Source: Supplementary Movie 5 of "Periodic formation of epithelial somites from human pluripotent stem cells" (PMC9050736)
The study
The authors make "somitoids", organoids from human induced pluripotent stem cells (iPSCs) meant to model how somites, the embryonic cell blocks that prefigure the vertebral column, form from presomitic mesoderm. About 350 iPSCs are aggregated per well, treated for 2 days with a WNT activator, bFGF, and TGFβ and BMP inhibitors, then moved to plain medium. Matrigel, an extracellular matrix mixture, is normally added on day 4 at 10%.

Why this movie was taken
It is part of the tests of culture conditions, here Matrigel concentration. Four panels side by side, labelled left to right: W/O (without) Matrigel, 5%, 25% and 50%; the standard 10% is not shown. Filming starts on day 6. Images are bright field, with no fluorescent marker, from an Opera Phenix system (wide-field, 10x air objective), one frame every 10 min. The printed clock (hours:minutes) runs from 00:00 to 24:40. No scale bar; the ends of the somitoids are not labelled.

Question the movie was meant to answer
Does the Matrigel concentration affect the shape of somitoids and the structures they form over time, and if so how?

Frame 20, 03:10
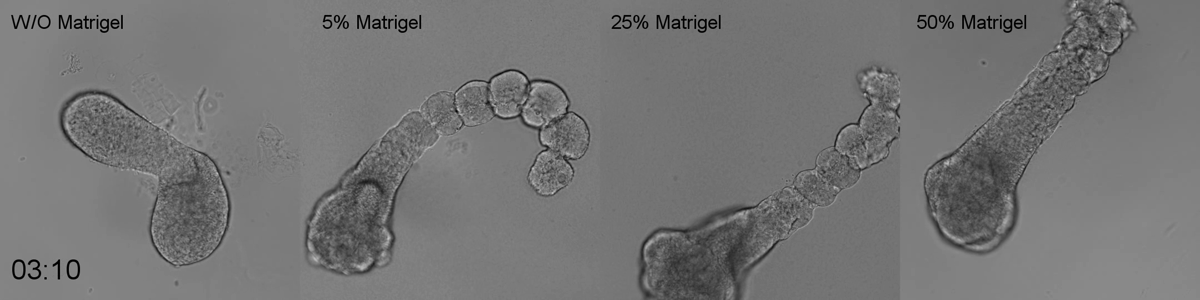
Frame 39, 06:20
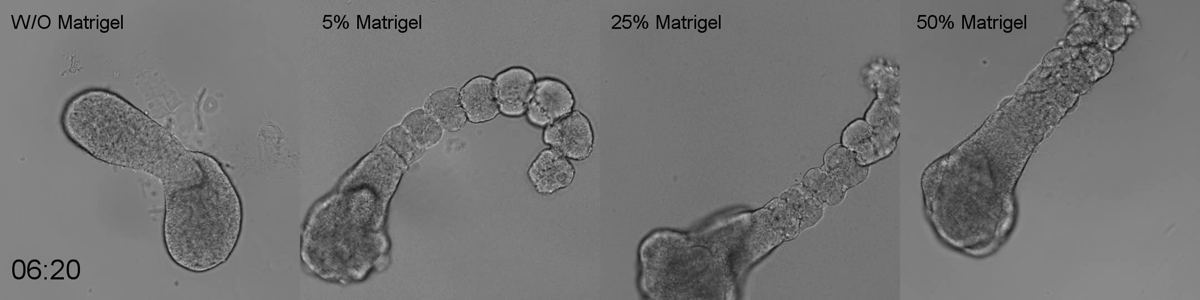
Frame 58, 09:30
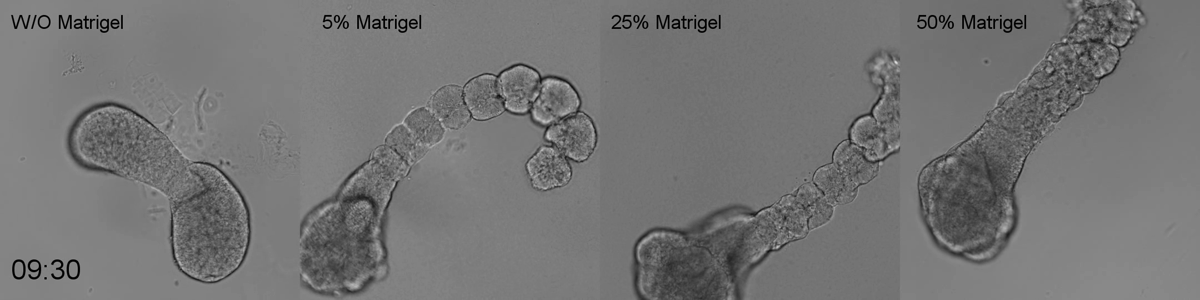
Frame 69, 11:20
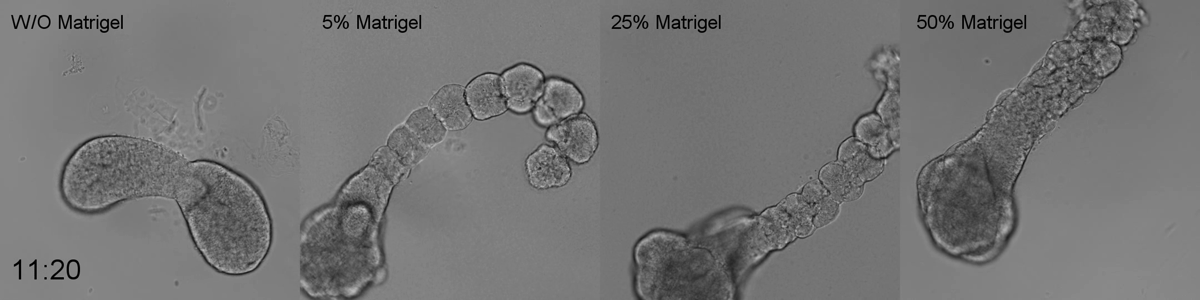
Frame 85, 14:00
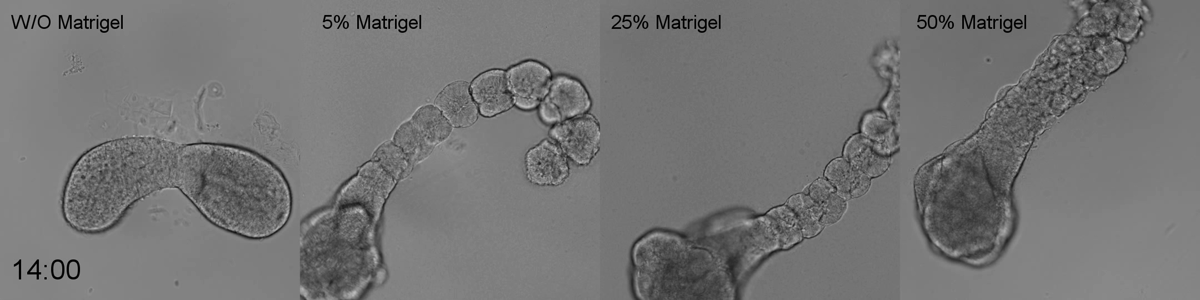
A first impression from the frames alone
Paired units may arise by late lengthwise splitting of single segments. Seen: early on, several mid-chain levels look like single rounded blocks with transverse clefts. Later the same stretch reads as two rows of smaller rounded units. Established: in embryos left and right somites form in separate presomitic strips beside the midline. Inference: if the transverse boundary forms first and the lengthwise one later, pairing here would be a secondary division of a segment, perhaps set by a maximum stable epithelial size, and not a prior left-right arrangement. Resolution and possible rolling of the chain limit this.

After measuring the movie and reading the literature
When paired segments form cannot be told here
In one human somite organoid grown in 25% Matrigel, one of three tracked segments gained a clear lengthwise seam only late while the one segment filmed as it formed looked two-part from the start, so a single-plane movie cannot show whether pairs arise by splitting a finished segment.

The needed test, counting lumens or apical centres in one live segment from its first cleft, cannot be run: the film is bright field, one plane, one 25% sample. Whether pairs here arise by lengthwise splitting of a finished segment therefore cannot be decided.

What is seen. Three levels of the chain were tracked and unwarped. One of three, level A, has no stable mid-seam until about frame 91 (15 h) and then one that strengthens to the end. This part of the report is real in the pixels. Level B's seam settles at about frame 59, near the edge of the measuring window. Level C, the only one filmed as it forms, has its dark line in place from frames 11-19, and its lower half is cleft at frames 5-17, before the upper notch is clear. So C does not follow the proposed sequence. Seams appear in the order C, B, A, but age runs B, A, C, so one fixed delay after the transverse boundary does not fit.

What speaks for hidden pairs in A and B. Both show extra outlines in the first frames. In the paper's DAPI stack the newest level looks single in one plane and multi-cavity in another, and a fixed paired somitoid shows two ZO-1 foci in small levels near the neck. Imaging was wide-field, NA 0.3, manually focused.

What speaks against that reading. In the 10% 'Paired somites' panel, two of two levels gain a stable seam only late, and one of them takes shape on film well before. Either a groove is slow to become visible in real pairs, or partition really follows the transverse boundary. A's lower outline darkens after its seam settles, so that optical change did not come first; C's seam deepens without outline change. Texture inside A drifts little across the width, while an injected drift was recovered, so strong rolling is unlikely for A. The seam score is not specific: the intended 5% negative control reached similar depth.

The paper states that a single somite or a pair forms at one time and that 25% somites are skewed. It does not discuss seam timing in the passages read; Supplementary Fig 14a was not available. Eight searches found no report of lengthwise splitting, but missed related organoid papers.

I put pairs present at formation with a late-visible groove at about 60%, and true late partition in some levels at about 20%. The cause of the late seam is untested, and no claim extends beyond the levels counted.

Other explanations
1. Secondary lengthwise partition of a single block (the first reader). For: A (1 of 3 at 25%) and P1, P2 (2 of 2 at 10%) gain a stable seam late; A's notch width grows 20-27%. Against: C is two-part at formation; extra outlines in A and B at f1-f9; onset order does not follow age. Untested: lumen count. Probability about 0.2, for some levels only.
2. Rolling of a z-stacked pair into view as sole cause. For: width grows without length; overlapping arcs. Against: texture in A drifts only about 4 of 96 box units while an injected 1 unit per step was recovered (53 against 4 over 49 steps). P1 drifts -11.2, so roll cannot be dismissed there. Probability about 0.1.
3. Irregular, skewed or multi-lumen subdivision caused by high Matrigel. For: the paper reports skewed, convoluted 25% somites. Against: late seams also at 10%. Probability about 0.1.

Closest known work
PMC9050736 (source, opened): nearest. Same organoids; reports pairs forming at one time and skewed 25% somites. Left as new: only that the visible mid-seam can lag the transverse boundary by hours in bright field, cause unknown.
PMC8906808 (opened at passages): human somitoids with rosettes, no AP axis, no bilateral arrangement; no chain or pairing sequence.
PMC12717004 (opened at passages): human trunk-like structures; passages read say nothing on late splitting.
PMC13555414 (opened at passages): somitoid culture conditions; no passage on pair formation found.
PMC11469962 (abstract only): human RA-gastruloids, neural tube flanked by somites.
PMC2759537 (abstract only): chick somites, epithelialization starts medially.
Eight searches returned no report of a formed somite splitting lengthwise; axioloid and segmentoid papers were not retrieved, so this absence is weak.

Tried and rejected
Threshold mask of the chain: includes the halo, too coarse. First seam score over the whole width: dominated by edge curvature, so restricted to the central 0.3-0.7; the restriction was chosen after seeing that result. Roll code in a check failed and was replaced by brute-force shift with injected-shift check. Negative control failed: 5S1 and 5S2 carry a second lower lobe and dip to about -1.16 and -0.80. B's roll value at the end is unreliable because its distal notch track drifts after about f123. The earlier idea that focus change explains A's seam is weakened: the lower-edge change follows the seam. The statement that pairs are 'mostly' present from the start was withdrawn: it rests on one level.

